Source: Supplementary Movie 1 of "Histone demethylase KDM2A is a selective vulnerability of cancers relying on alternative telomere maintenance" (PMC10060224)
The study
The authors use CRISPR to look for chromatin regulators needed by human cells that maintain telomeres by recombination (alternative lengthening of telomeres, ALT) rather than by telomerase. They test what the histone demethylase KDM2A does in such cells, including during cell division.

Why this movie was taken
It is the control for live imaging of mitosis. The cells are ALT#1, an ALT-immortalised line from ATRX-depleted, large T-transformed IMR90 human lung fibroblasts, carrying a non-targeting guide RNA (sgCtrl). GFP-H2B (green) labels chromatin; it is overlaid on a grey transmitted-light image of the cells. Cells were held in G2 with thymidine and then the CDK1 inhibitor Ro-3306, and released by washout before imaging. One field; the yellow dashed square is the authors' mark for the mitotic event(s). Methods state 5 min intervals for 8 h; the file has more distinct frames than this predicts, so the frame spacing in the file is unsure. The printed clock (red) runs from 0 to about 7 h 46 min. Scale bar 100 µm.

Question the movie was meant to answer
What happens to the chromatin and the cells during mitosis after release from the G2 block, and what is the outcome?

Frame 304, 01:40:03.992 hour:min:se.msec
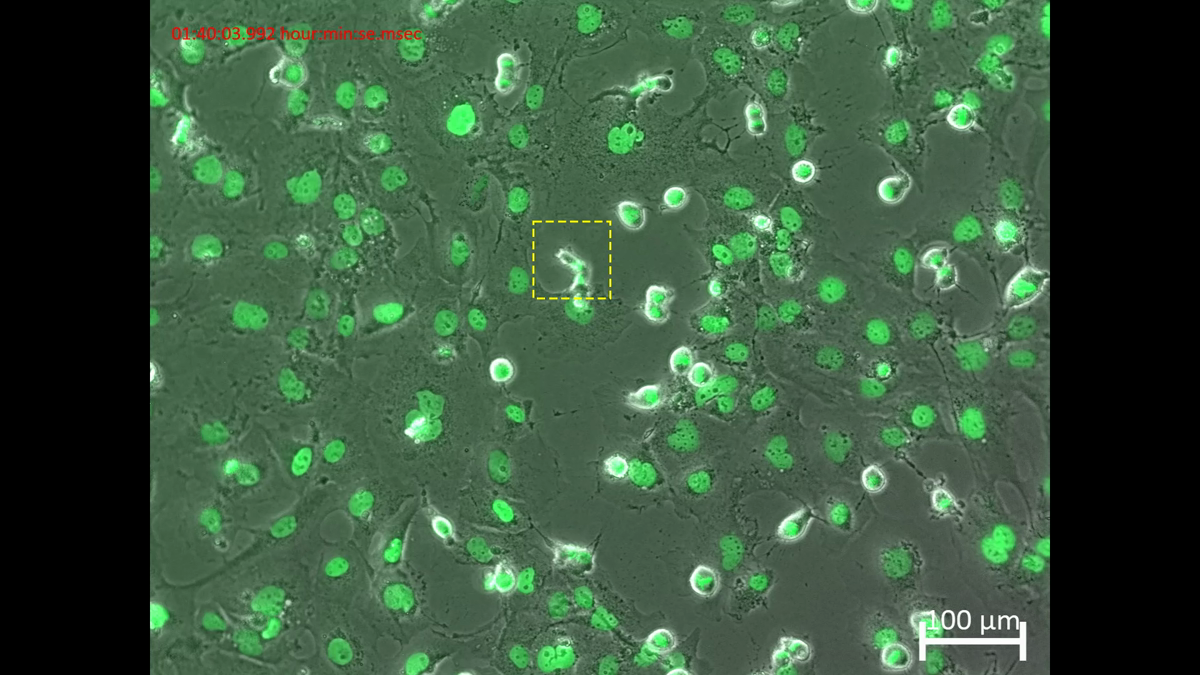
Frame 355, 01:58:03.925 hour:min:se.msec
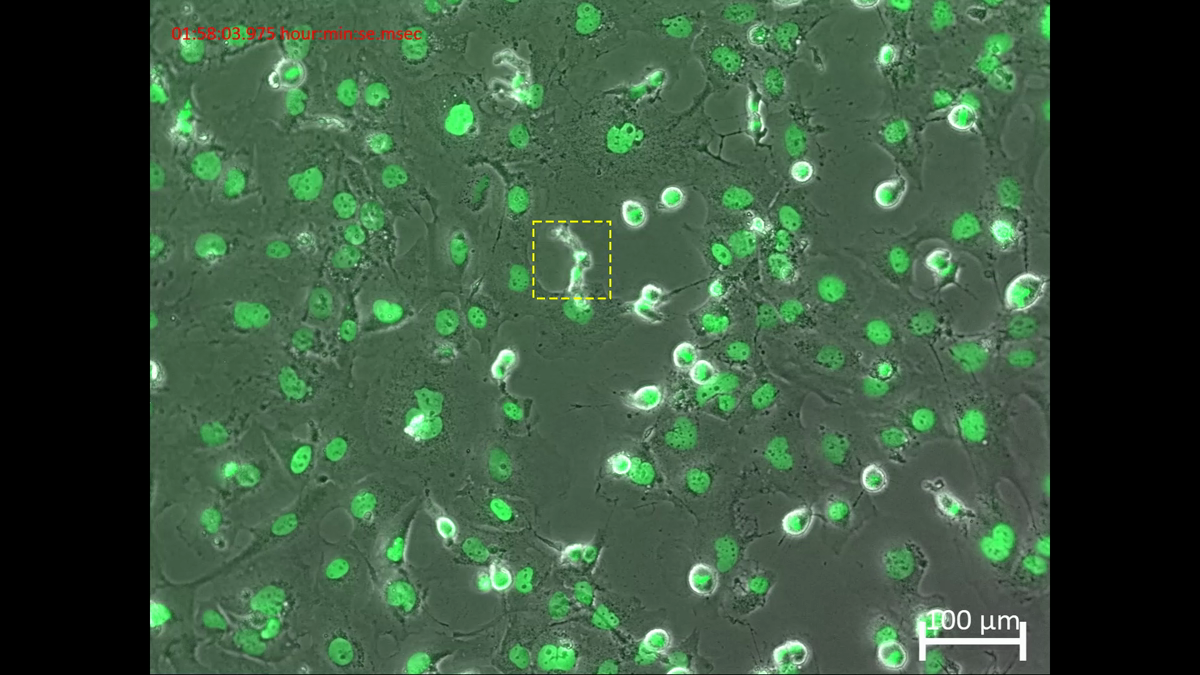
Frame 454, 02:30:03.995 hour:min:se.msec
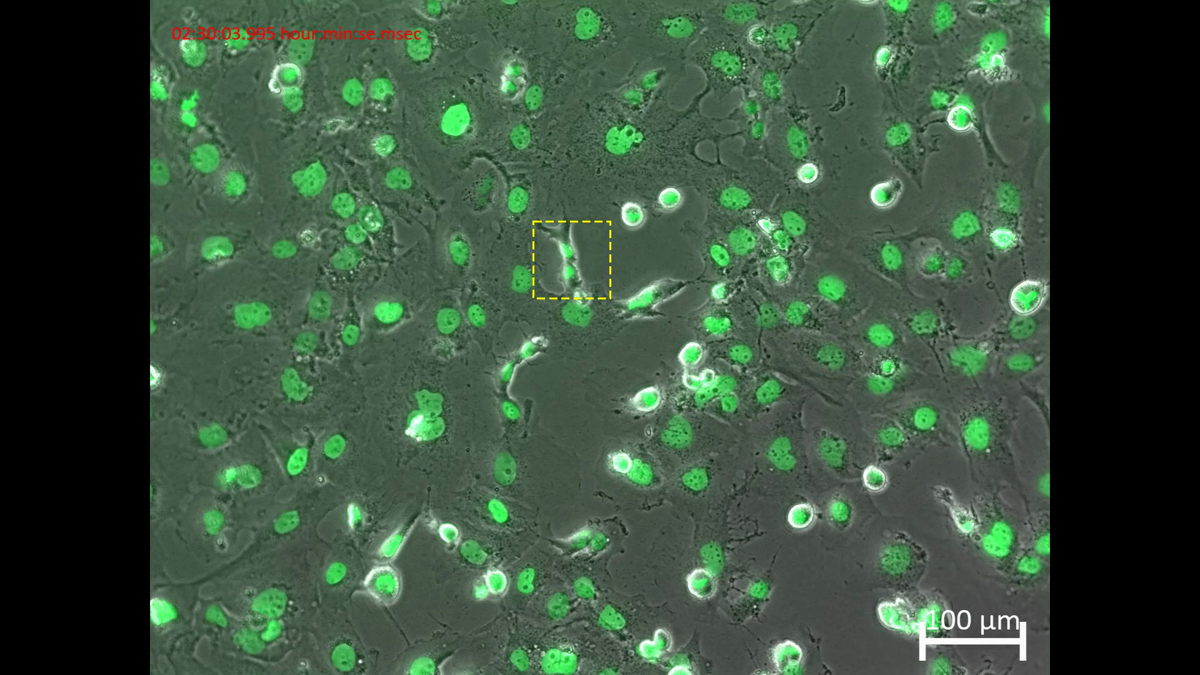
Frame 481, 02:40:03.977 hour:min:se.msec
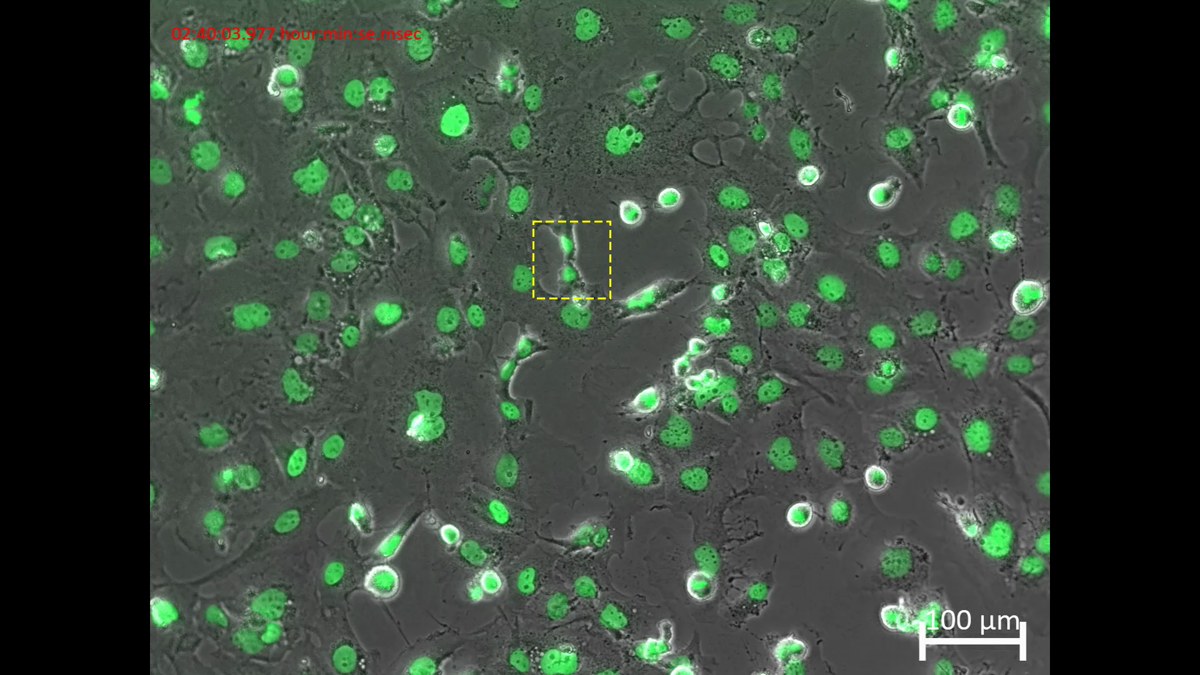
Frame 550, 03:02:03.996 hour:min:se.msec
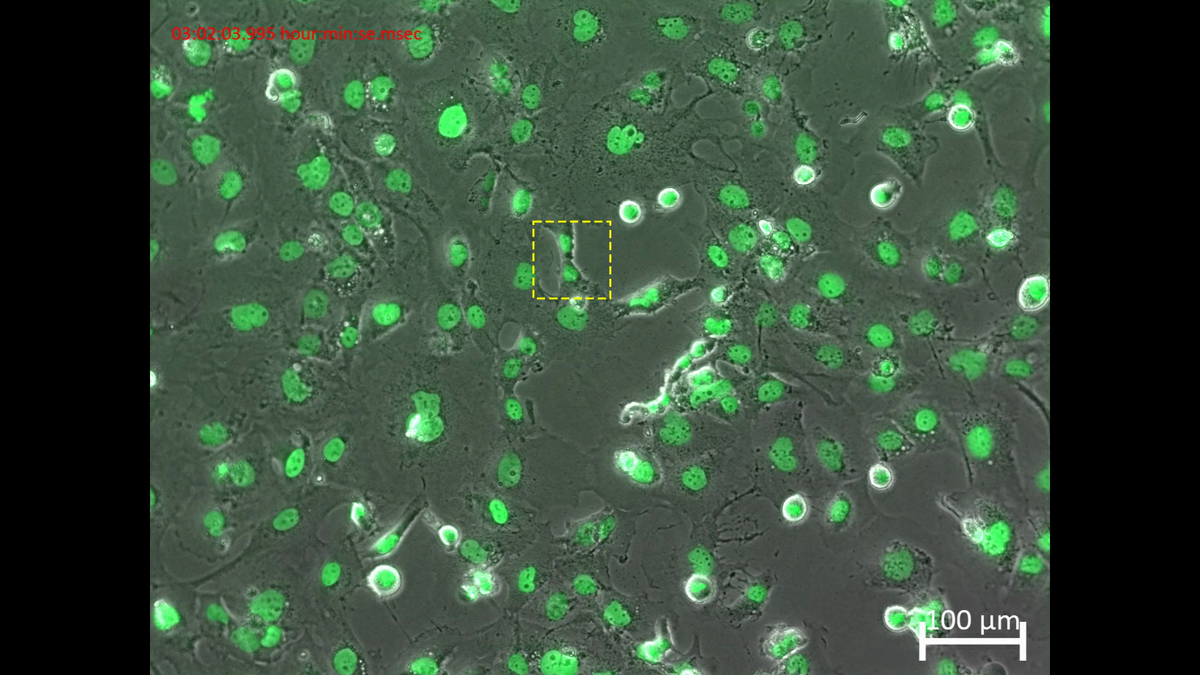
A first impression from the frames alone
Probably binucleate cell enters mitosis with both nuclei together, stays round about two hours, divides unevenly, and ends as one large lobulated H2B mass. Seen: two touching smooth nuclei at about 1:00 become one condensed mass in one rounding cell by about 1:36. The cell stays a sphere until about 3:46, makes two lobes with unequal H2B by 3:52, then becomes ragged. Several H2B bodies are visible around 4:35 to 5:05. From about 5:40 these merge in the image into one very large lobulated mass, which persists to the end. Established: two nuclei in shared cytoplasm usually enter mitosis together, and extra centrosomes promote multipolar spindles. Inference: furrowing started but the chromatin was regathered into one polyploid, lobulated nucleus, so one division failure feeds the next. The earlier notes stop at three H2B bodies; the later coalescence is additional.

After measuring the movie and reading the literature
Two-nucleus cell divides unevenly, nuclei stay separate
One control cell that starts with two nuclei condenses them into one three-armed chromosome plate, divides late and unevenly, and ends with three or four separate nuclei packed side by side rather than one fused nucleus, an outcome already filmed in other cells.

This report concerns one cell; spindle poles, membranes and depth were not imaged, so mechanism is inferred.

A cell that fails to divide usually keeps two nuclei and two sets of centrosomes, and its next mitosis often has extra poles (established; PMC3208627). The cell at the right edge of this control movie fits that picture. Two nuclei, each with the H2B signal of an average nucleus in the field, touch at the start, drift about 41 um apart and meet again. They condense together inside one contracting outline and form one mass by about 1:23. The plate is then a three-armed Y. Anaphase comes at 3:40, about 2 h 17 min after condensation; a single-nucleus neighbour took about 1 h. That is one comparison, and a cell with one large nucleus was also slow, so the delay cannot be assigned to having two nuclei. The furrow near 3:50 leaves 63-72% of the H2B on one side, with some saturation.

The reader's added claim, merger into one large nucleus, fails. Three H2B bodies, later four, stay distinct. The upper-middle cleft keeps 0.58-0.79 of peak brightness, similar to the two separate starting nuclei. The bodies do pack tightly for a while: a low threshold joins them, solidity rises to 0.91, and the middle/lower-left cleft becomes shallow (0.73-0.80) before reopening.

Did the furrow regress? The bright phase line across it fades from about 4 to below 1 local SD within about 30 min, while in one normal division beside it the line persists at 3.0-6.7. This supports regression at that furrow. A later line between upper and middle bodies (mostly 2-4, but 1.1 at one frame) suggests a second boundary. I therefore favour three-way anaphase ending in two cells, one with two or more nuclei, over one cell or three, but this is a modest preference.

A search for paired nuclei collapsing into one mass recovered this cell and gave no other clear case in Movies 1, 2, 3 or 5, with one ambiguous hit in Movie 5. Furrowing followed by regathered nuclei was seen by eye in one cell each of Movies 2 and 3.

The paper pools 32 of 134 control mitoses as not normal, without classes or starting nuclear number, and does not describe this cell. The sequence is in print: PMC4891019 filmed multinucleated cells splitting several ways and fusing back, including three daughters becoming two. What remains is one further example in an ALT control line, with its end state corrected.

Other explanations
1. Complete three-way division, three touching daughters. For: late phase lines beside the bodies. Against: no ridge between middle and lower-left (0.9-1.7). About 25%.
2. All nuclei in one cell. For: one smooth outline at frames 757-817 and ridge below 1. Against: upper-middle ridge 2.0-4.0 later. About 20%.
3. Two overlapping starting cells. For: nuclei 41 um apart at frame 97. Against: one chromosome mass in one outline, synchronous entry. About 5%.
4. Cell fusion during the movie. Against: nuclei touch at the start; no border seen to dissolve. About 3%.
5. Slippage without anaphase. Against: H2B separates at frame 661 and a furrow follows. Below 5%.
6. 'One mass' is a display/threshold effect of close packing. About 90%; this accounts for the reader's end state.
7. Synchronisation drugs cause the delay or errors. Untestable: no unsynchronised movie.

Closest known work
Nearest, opened: PMC4891019. Time-lapse of LC-HK2 H2B-GFP and RPE-1 cells after chrysotile: multinucleated cells enter multipolar mitosis, split into 2-4 daughters that often fuse again into bi- or multinucleated cells; three-way telophase with two daughters fusing to leave two. Same sequence and same likely end state. Differs: trigger, cell types. Left as new: only that one such cell occurs in this ALT control line.
PMC5355243 (opened): binucleate HBEC cell, tripolar mitosis, three unequal daughters by FISH; division completed.
PMC3208627 (opened): binucleate cells enter mitosis; p53 loss raises multipolar division; tripolar p53-/- MEF. Cytochalasin-induced.
PMC3248137 (opened): tetraploid mouse fibroblasts, over 80% multipolar mitoses after DCB (their data not shown).
PMC6721694 (opened): polyploid cells from cytokinesis failure or fusion favour multipolar division after heat.
PMC3343085 (not opened; abstract opening): telomere dysfunction causes cytokinesis failure; short telomeres, not ALT.

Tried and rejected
One fused nucleus: rejected by persistent clefts, noting the low-threshold blob and rising solidity that favoured it. Two starting cells: not favoured. Polyploidy from integrated H2B after exit: unusable; it rises from about 564 to 700-929 then falls, with saturation, haze shifts and touching neighbours. Delay due to two nuclei: not shown; only one comparison cell, and a cell with one large nucleus was also round for about 2 h. Automatic census of rounded cells: 13 detections including a scale-bar false hit, no rate claimed. Search for further binucleate entries: recovered only the target in Movie 1, none clear elsewhere. RO-3306 artefact in print: no direct match.

